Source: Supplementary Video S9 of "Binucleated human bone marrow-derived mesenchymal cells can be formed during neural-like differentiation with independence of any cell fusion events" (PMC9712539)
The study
The authors culture mesenchymal stromal cells from the bone marrow of healthy human donors (hBM-MSCs, passage 3–4), place them in a neural induction medium (retinoic acid, dibutyryl cAMP, BDNF, GDNF, IGF-1), and film live cells to follow cell shape and nuclei. They had earlier seen unusual nuclei, including two nuclei in one cell, in such cultures and wanted to know how these arise.

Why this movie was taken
It is one of a set following nuclei in living cells during induction. Cells were transfected with histone H2B-GFP one day before neural differentiation; green reports chromatin, so it marks the nuclei of transfected cells. Grey is phase contrast, overlaid in a single panel. Cells without green may simply be untransfected. A white arrow in the first frame appears to mark the cell to follow. The dishes were gridded (ibidi Grid-500). Widefield microscope; images every 30 min within the first 71 h after induction medium was added. The exact time span of this clip is not stated; no clock or scale bar is visible in the frames supplied.

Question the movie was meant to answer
Do the shape, position or number of nuclear bodies in a cell change during neural induction, by what process, and does the cell outline change too?

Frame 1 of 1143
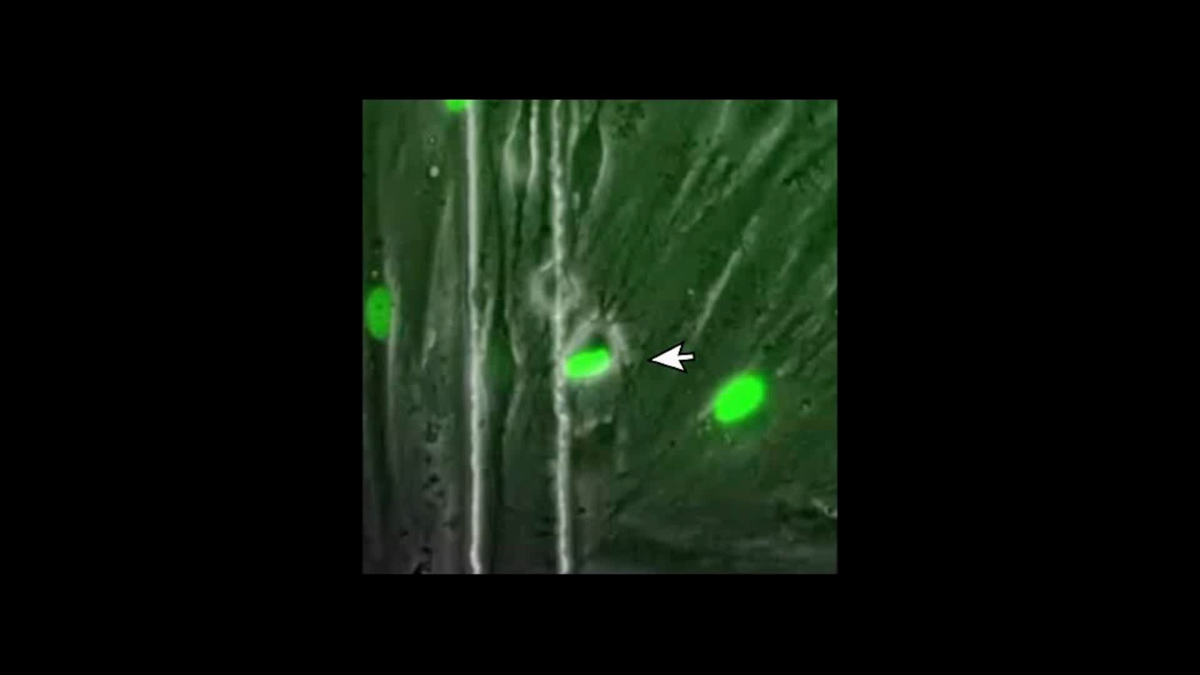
These are mesenchymal stromal cells from human bone marrow, normally flat and fibroblast-like, held spread by focal adhesions and contractile actin bundles. In such cells the nucleus is usually a smooth oval, flattened by overlying actin and tethered through LINC complexes to actin, microtubules and intermediate filaments, so remodelling of the cytoskeleton can move or deform it. The induction medium combines retinoic acid, which acts through nuclear receptors, with dibutyryl cAMP, which in many cell types lowers RhoA-driven contractility, plus growth factors. The experiment asks whether a cell with two nuclear bodies gets them by division, fusion or reshaping of one nucleus.

Most cells here are still broad or elongated and aligned with their neighbours, and the labelled neighbours carry single, smooth oval nuclei, as expected of interphase. The arrowed cell differs: its H2B-GFP chromatin forms one short, blunt bar, slightly hollowed on one side, beside a dark pocket and within a phase-bright rim, suggesting that the cell body there is retracted and thicker. The bar is probably an interphase nucleus indented or seen partly edge-on, but a metaphase plate in a rounding cell is not excluded; separation into two sets of chromatin would distinguish them. The long, straight vertical ridges are probably dish grid lines, not cell processes.

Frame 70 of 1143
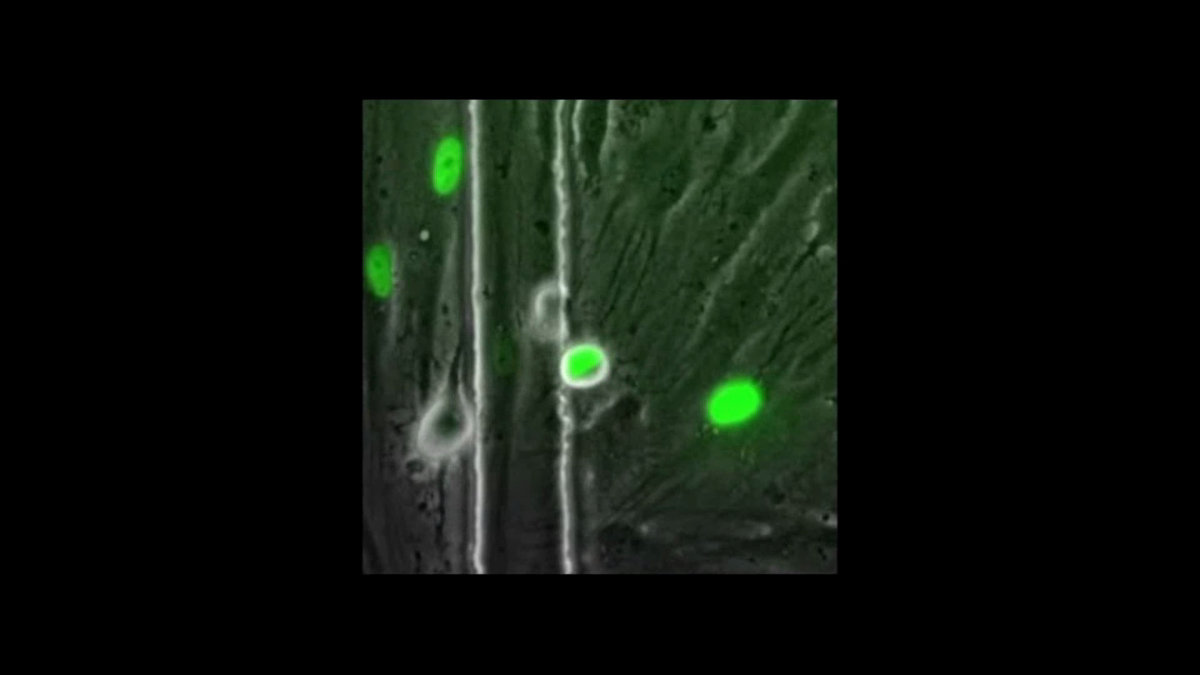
The arrowed cell completes its retraction into a small, phase-bright sphere, while its nucleus stays a single chromatin body that changes shape and position. The H2B-GFP signal passes from a hollowed bar to a half-moon, swings around the cell's edge, fills out to a near disc, and ends as a blunt half-moon facing the opposite way. Chromatin never separates into two sets, so the metaphase reading is now weaker; an interphase nucleus turning and deforming fits better. Loss of adhesion and stress-fibre tension probably frees the nucleus to round up and be moved by microtubule motors or cortical actin flow, though tilting of the whole cell could contribute. Early cell death is also possible, but the chromatin has not fragmented.

An unlabelled cell between the left-hand neighbours and the dish ridge also contracts into a teardrop with a tapering process, so rounding is not unique to the arrowed cell. The spread neighbours keep smooth oval nuclei; two of these move in opposite directions, suggesting migration rather than stage drift.

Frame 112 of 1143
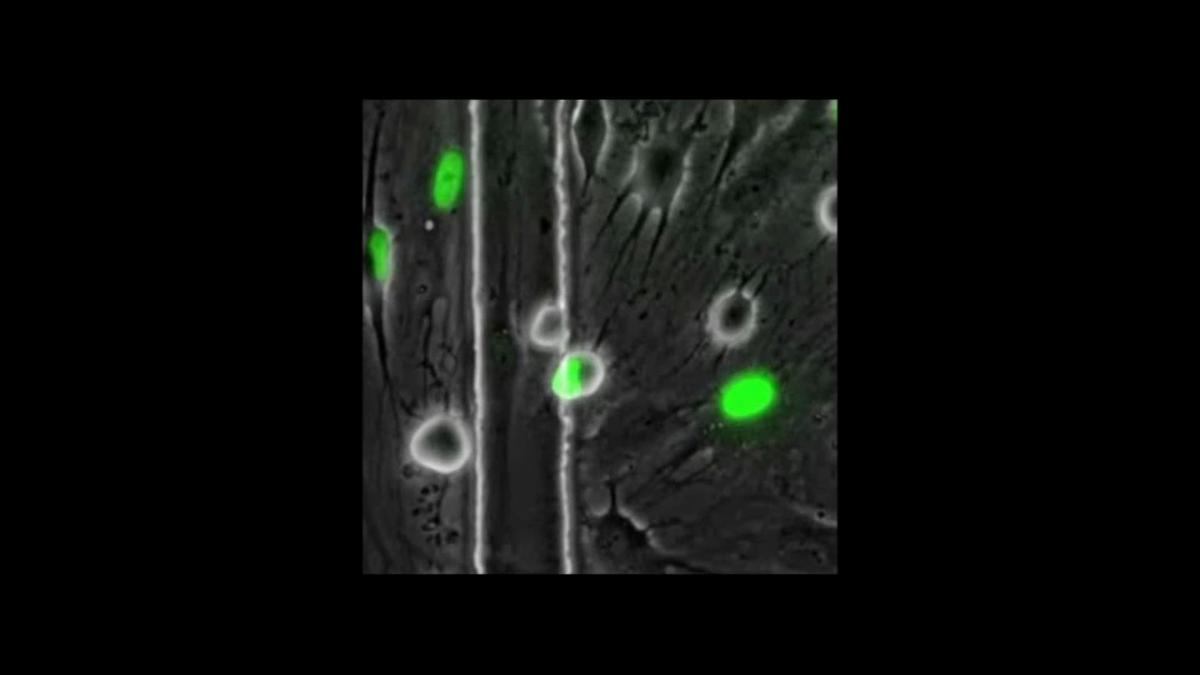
The contraction now spreads through the culture, so the arrowed cell looks like an early example of a shared response. An unlabelled cell near the brightest nucleus draws in from a spread sheet to a small ring, slowly at first and then quickly, leaving thin strands that are probably retraction fibres still anchored to the dish. Cells at the top and bottom pull in around their bodies while keeping tapered processes, and the earlier teardrop becomes nearly round. Reduced RhoA-driven tension and adhesion under cAMP, letting the cortex recoil, would fit; mitotic rounding of some unlabelled cells cannot be excluded.

In the arrowed cell, the nucleus stays single and eccentric. It develops a notch facing the cell centre, then shifts along the periphery and bulges past the phase-bright rim, suggesting that it is pushed against the cortex by whatever fills the centre. At the left margin, a labelled nucleus narrows as its cell becomes spindle-shaped, consistent with cell shape constraining nuclear shape, though it may also be turning edge-on.

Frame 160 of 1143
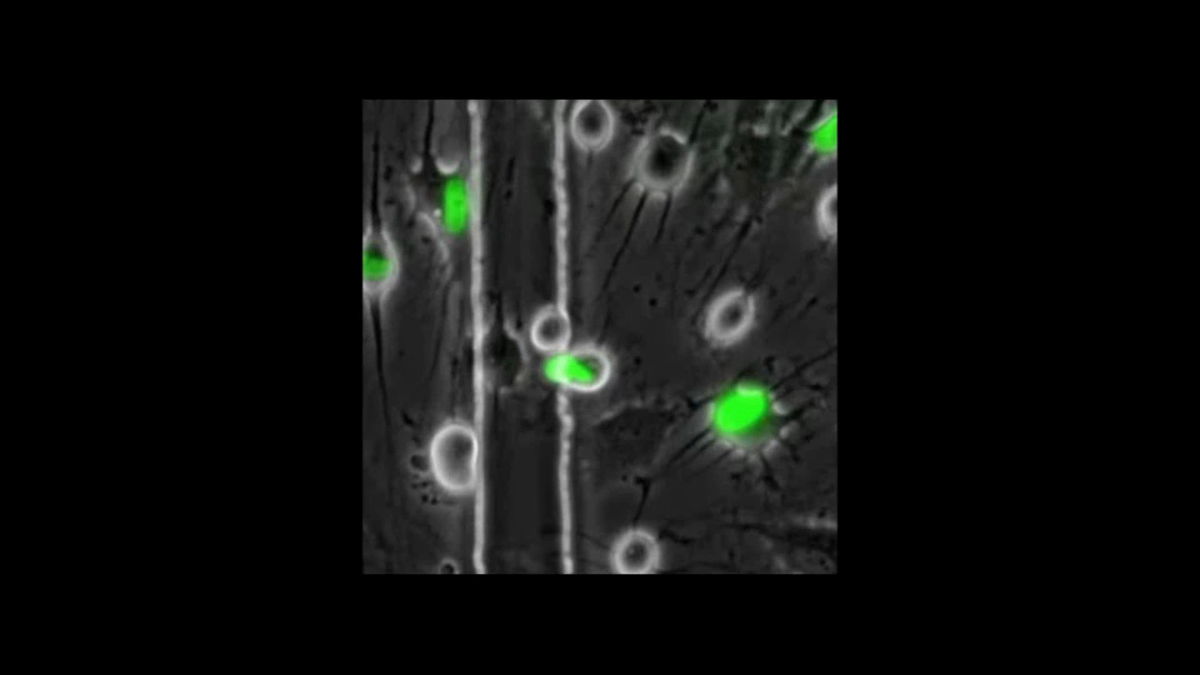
The contraction now reaches labelled cells, whose nuclei stay single and show no mitotic chromosome figures, so interphase retraction fits them better than mitotic rounding. The cell with the brightest nucleus draws in late in the interval, leaving radial strands, probably retraction fibres. Its nucleus shifts to one side of the shrinking body, perhaps as anchoring actin disassembles. At the left margin, the spindle cell rounds while keeping tapered processes, and its narrow nucleus curves, then becomes compact. The upper-left cell starts last; its nucleus moves along the cell and narrows as the edge recoils. Unlabelled cells at the top and bottom round up, the bottom one early and fast.

In the arrowed cell, chromatin first fills into a near disc displaced beyond the rim, then lengthens into a bar reaching back inside, briefly waisted. This suggests a pliable nucleus squeezed or pulled by cytoskeletal forces, though turning could contribute. The paler part is probably overlap with the dish ridge, not a second nucleus.

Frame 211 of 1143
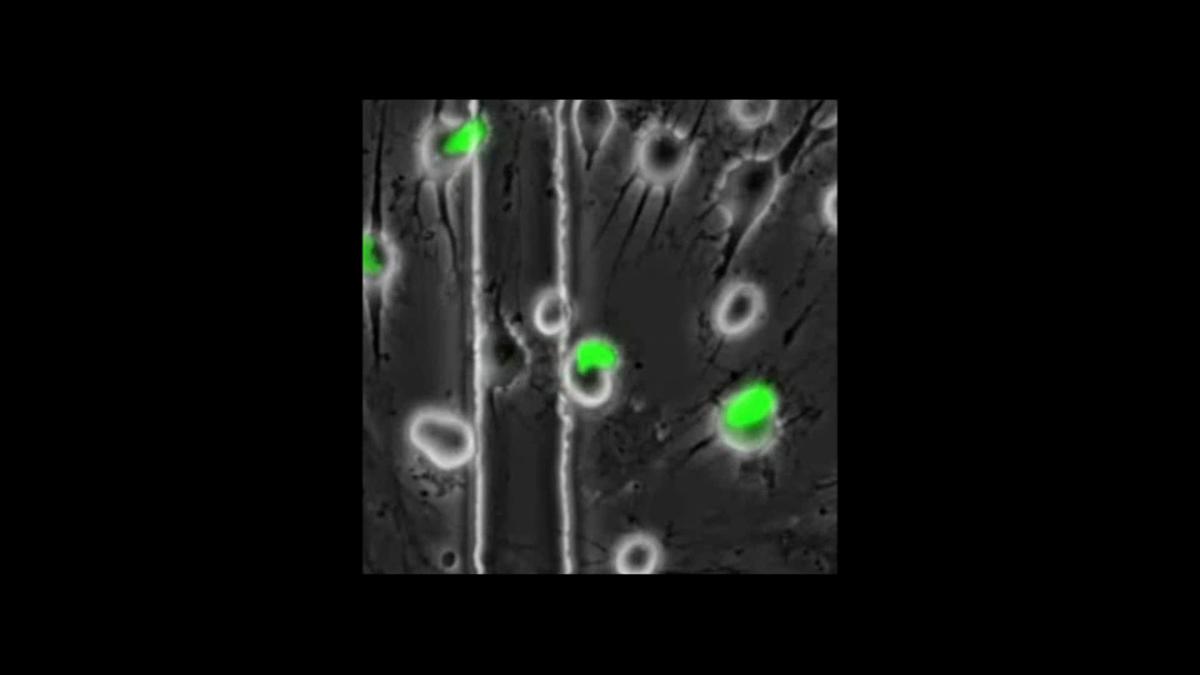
The arrowed cell's nucleus proves mobile and reversibly deformable, with no sign of division, and its movement reshapes the cell outline. Its single H2B-GFP body swings over the top of the cell and becomes a keyhole: the broad end pushes out a protrusion as long as the cell body, while a narrow stalk stays inside the rim. One image later the nucleus has relaxed to a bean, then a near disc, and the protrusion is gone; it then shifts to the opposite flank and ends notched again at the top. Microtubule motors or cortical actomyosin probably push and squeeze it, though cell turning may contribute to its apparent shape. Its even brightness off the ridge confirms that the pale part was overlap.

Retraction also displaces the labelled neighbours' nuclei. The upper-left cell rounds quickly early on, leaving a trailing process as its nucleus travels upward and turns crosswise; the left-margin nucleus hollows toward its cell centre. The brightest nucleus stays a smooth oval but sits off-centre as the body tightens.

At the upper right, a spread unlabelled cell narrows into a body with thick processes, while a round cell at the top sharpens into a teardrop and extends a short process, hinting that rounding may be transient.

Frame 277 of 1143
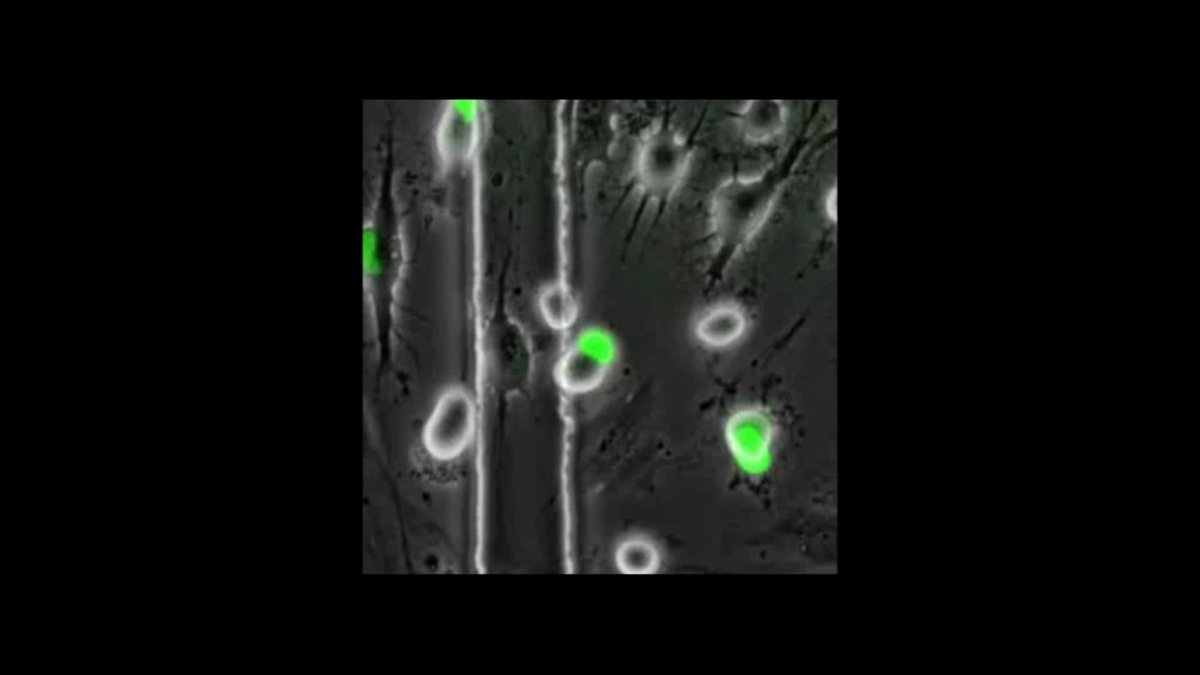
Rounding now proves reversible. The labelled cell at the left margin, earlier a compact body, gradually flattens back into a long spindle with a ruffled, many-stranded edge, so it has rebuilt adhesions. Its hollowed nucleus stretches into a narrow bar along the cell axis, consistent with renewed cytoskeletal tension reshaping it. This recovery argues against death as the general cause of rounding.

The cell with the brightest nucleus tightens slowly, then abruptly retracts late in the interval, leaving residue where it was anchored. Its single nucleus switches to the opposite side and bulges past the rim with a slight waist, repeating the arrowed cell's behaviour.

In the arrowed cell, the nucleus swings from the top down to the lower flank, then back up, changing from crescent to rounded cap without splitting, and its hollow keeps facing the cell centre. Rolling of the whole cell could look like this. However, a later study of such induced cells reports nuclei changing position while the cell's processes stay put (PMC10848534), so movement of the nucleus inside the cell is at least as likely.

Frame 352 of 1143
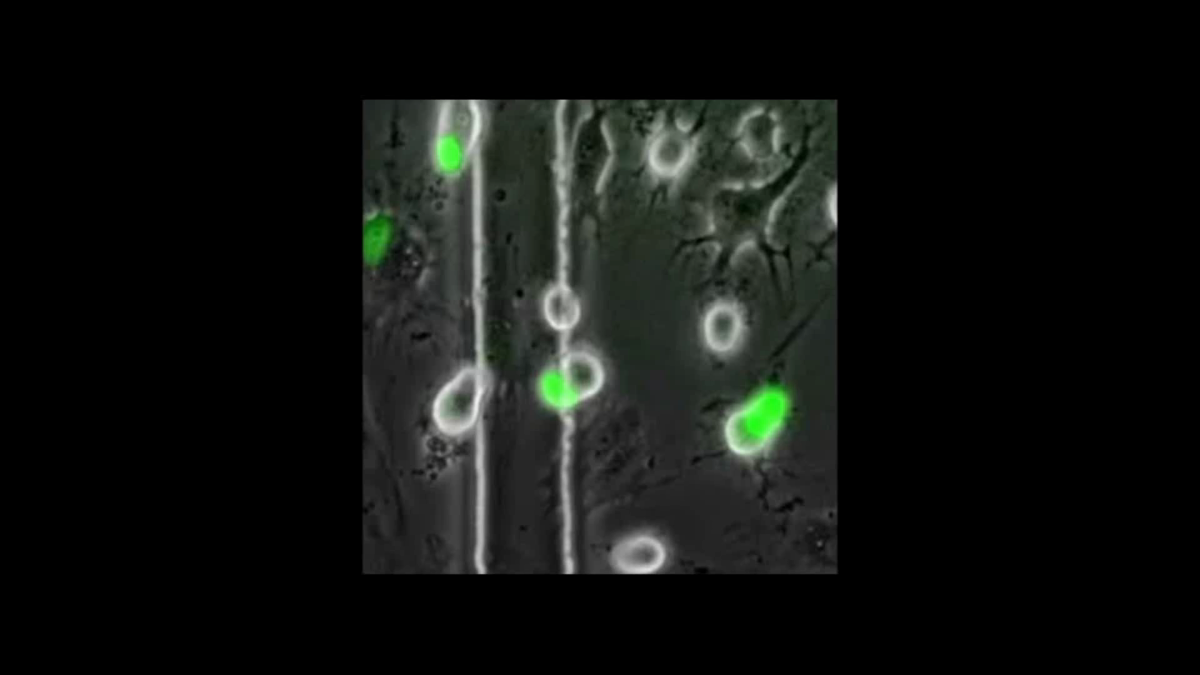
The labelled nuclei keep changing sides in rounded cells, while other cells flatten again, so this culture cycles between contraction and spreading out of step. In the arrowed cell, the single nucleus stays at one pole for most of the interval, alternating between a notched and a smooth cap, then appears abruptly on the opposite flank, lobed but undivided. The brightest nucleus swings across its cell, lengthens, then switches to the far end as a slightly waisted bar. The upper-left nucleus makes one quick end-to-end switch and stays there. Such jumps probably reflect cortical actomyosin or microtubule forces on an untethered nucleus, or whole-cell turning.

The left-margin cell spreads from spindle to thin sheet, and its narrow nucleus becomes broad, dimmer and dark-spotted, probably nucleoli; flattening would thin the chromatin and lower its signal. A faintly labelled cell between the ridges also flattens. At the upper right, an unlabelled cell extends several branched processes late on, while its spiky neighbour rounds up.

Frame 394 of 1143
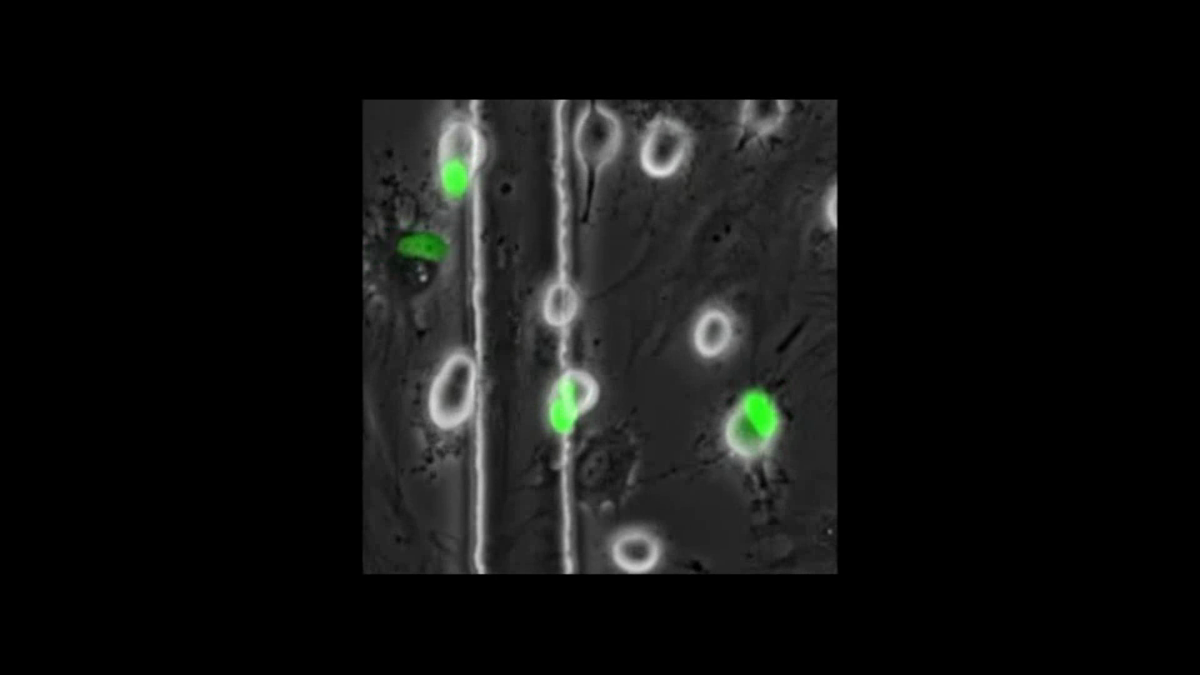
The arrowed cell's nucleus now deforms most clearly: its single H2B-GFP body goes from a lobed disc to a dumbbell, one lobe outside the rim and a smaller one inside, joined by a waist. It then lies lengthwise along the cell's flank, still two-lobed. The chromatin bridge persists, so a still image could suggest two nuclei although nothing has divided; constriction by cortical or perinuclear actin is a plausible cause.

The left-margin cell stays flat while its oval nucleus steadily turns crosswise and arcs around the granular cell centre. Whole-cell rolling cannot easily explain this, so internal forces, perhaps microtubule motors, probably move it.

The brightest nucleus shortens as its cell becomes rounder, keeping to one side. At the upper right, the branched unlabelled cell rapidly loses its processes, leaving faintly streaked, thin cytoplasm; it probably flattened, though retraction is possible. Its neighbour near the ridge instead draws into a teardrop with a tapered process, so neurite-like shapes here can be transient.

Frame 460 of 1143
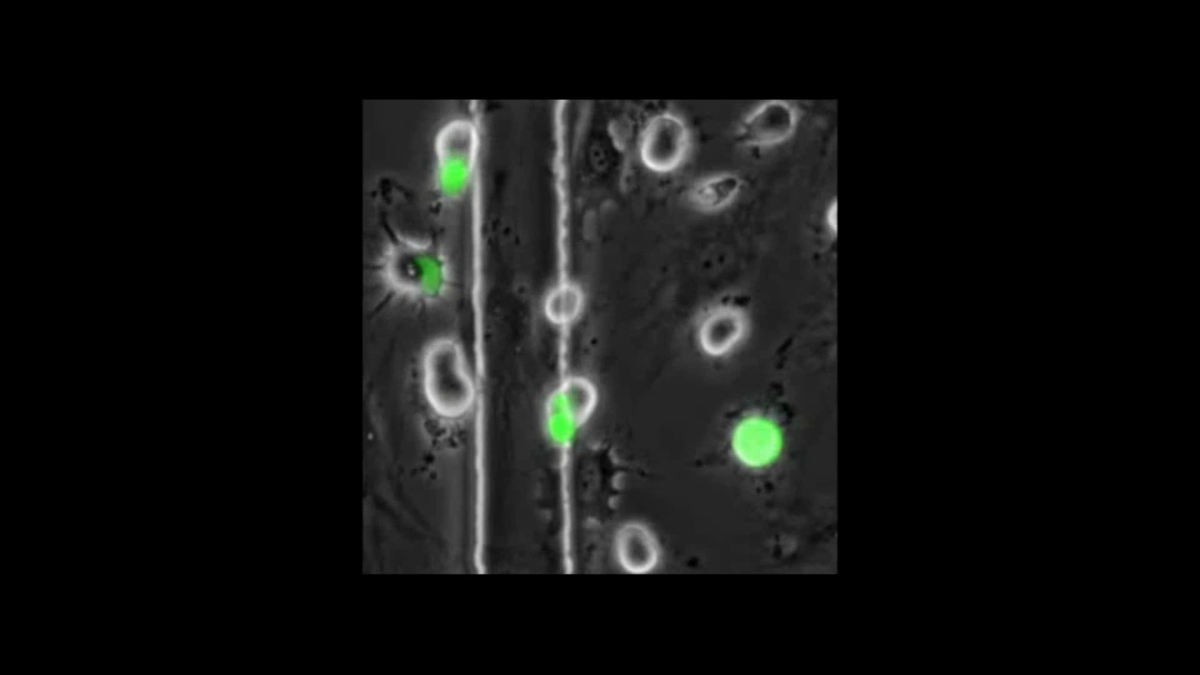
The arrowed cell's nucleus now holds its two-lobed form rather than passing through it: a larger lobe outside the rim and a smaller one inside stay joined even as the body tilts. A faint transverse cleft appears between them partway through, suggesting a fold or sustained constriction, perhaps by a perinuclear actin band, not completed division.

The left-margin cell begins a second retraction, its edge drawing in gradually and leaving radial strands. Its nucleus finishes its turn while the cell is still spread, then narrows to a crescent hollowed toward the granular centre, possibly the centrosome and organelles pressing on it.

The brightest nucleus shifts from cap to oval, then late and abruptly the H2B-GFP signal spreads over the whole spherical cell. Its brightest area grows by about 60% but the total signal hardly rises, which best fits one nucleus seen face-on above or below the focal plane; envelope breakdown is possible, and saturation would hide chromosome detail.

The unlabelled teardrop by the ridge keeps its process, then quickly flattens, exposing its nucleus and nucleoli, so this neurite-like shape was again transient. A granular unlabelled body appears near the upper right between two images, perhaps a loose cell that has settled.

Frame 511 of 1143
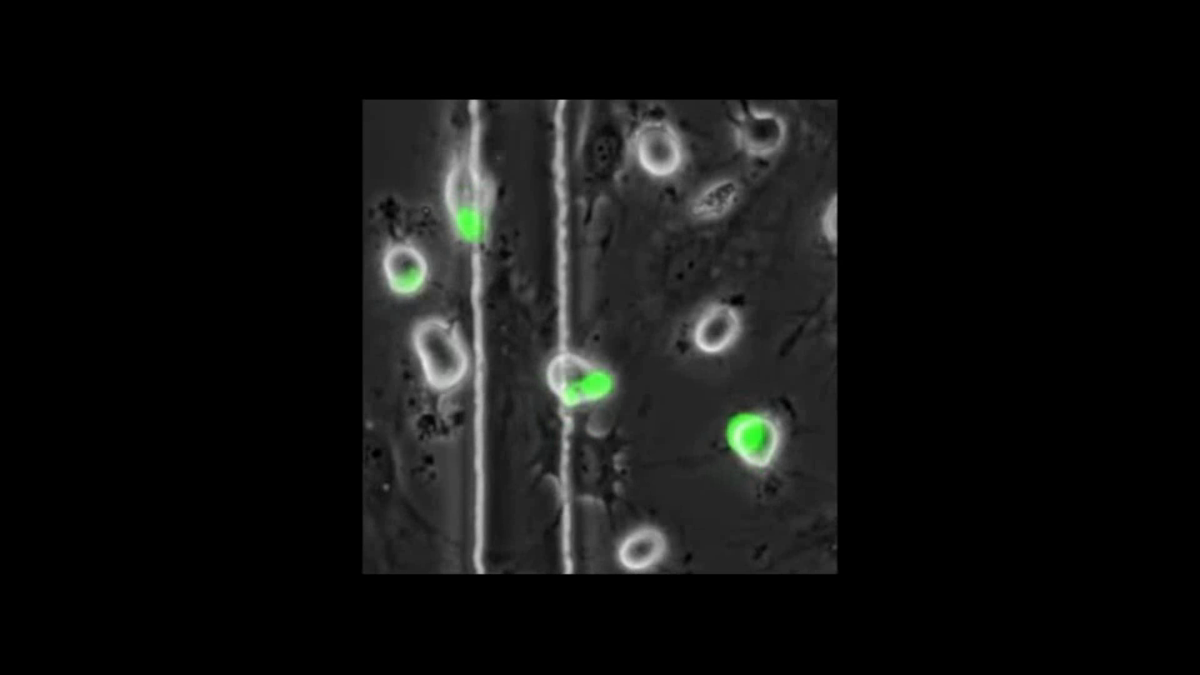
The brightest nucleus shows one compact body again: the H2B-GFP signal stops filling the sphere, becomes a waisted cap reaching past the rim, then late and quickly moves around the cell. Neither two chromosome sets nor fragments emerge, so the filled sphere was probably one intact nucleus seen face-on, enlarged by glare.

The arrowed cell keeps its connected two-lobed nucleus for most of the interval, then swings it abruptly to the opposite flank. Both lobes turn together, favouring rotation of the cell or nucleus over division.

The left-margin cell completes its second rounding, losing its radial strands as its crescent nucleus becomes a cap. The upper-left cell does the reverse, elongating and then fraying outward across the ridge with its nucleus at the advancing end, probably as adhesions re-form.

On the other ridge, a small unlabelled round cell blebs violently, and in the next image a larger spindle with a long process lies beside some residue there. It may be the same cell respreading, but a different cell moving in over a dying one is possible. The spindle vanishes after two images, by flattening or detaching, so this neurite-like form was also brief.

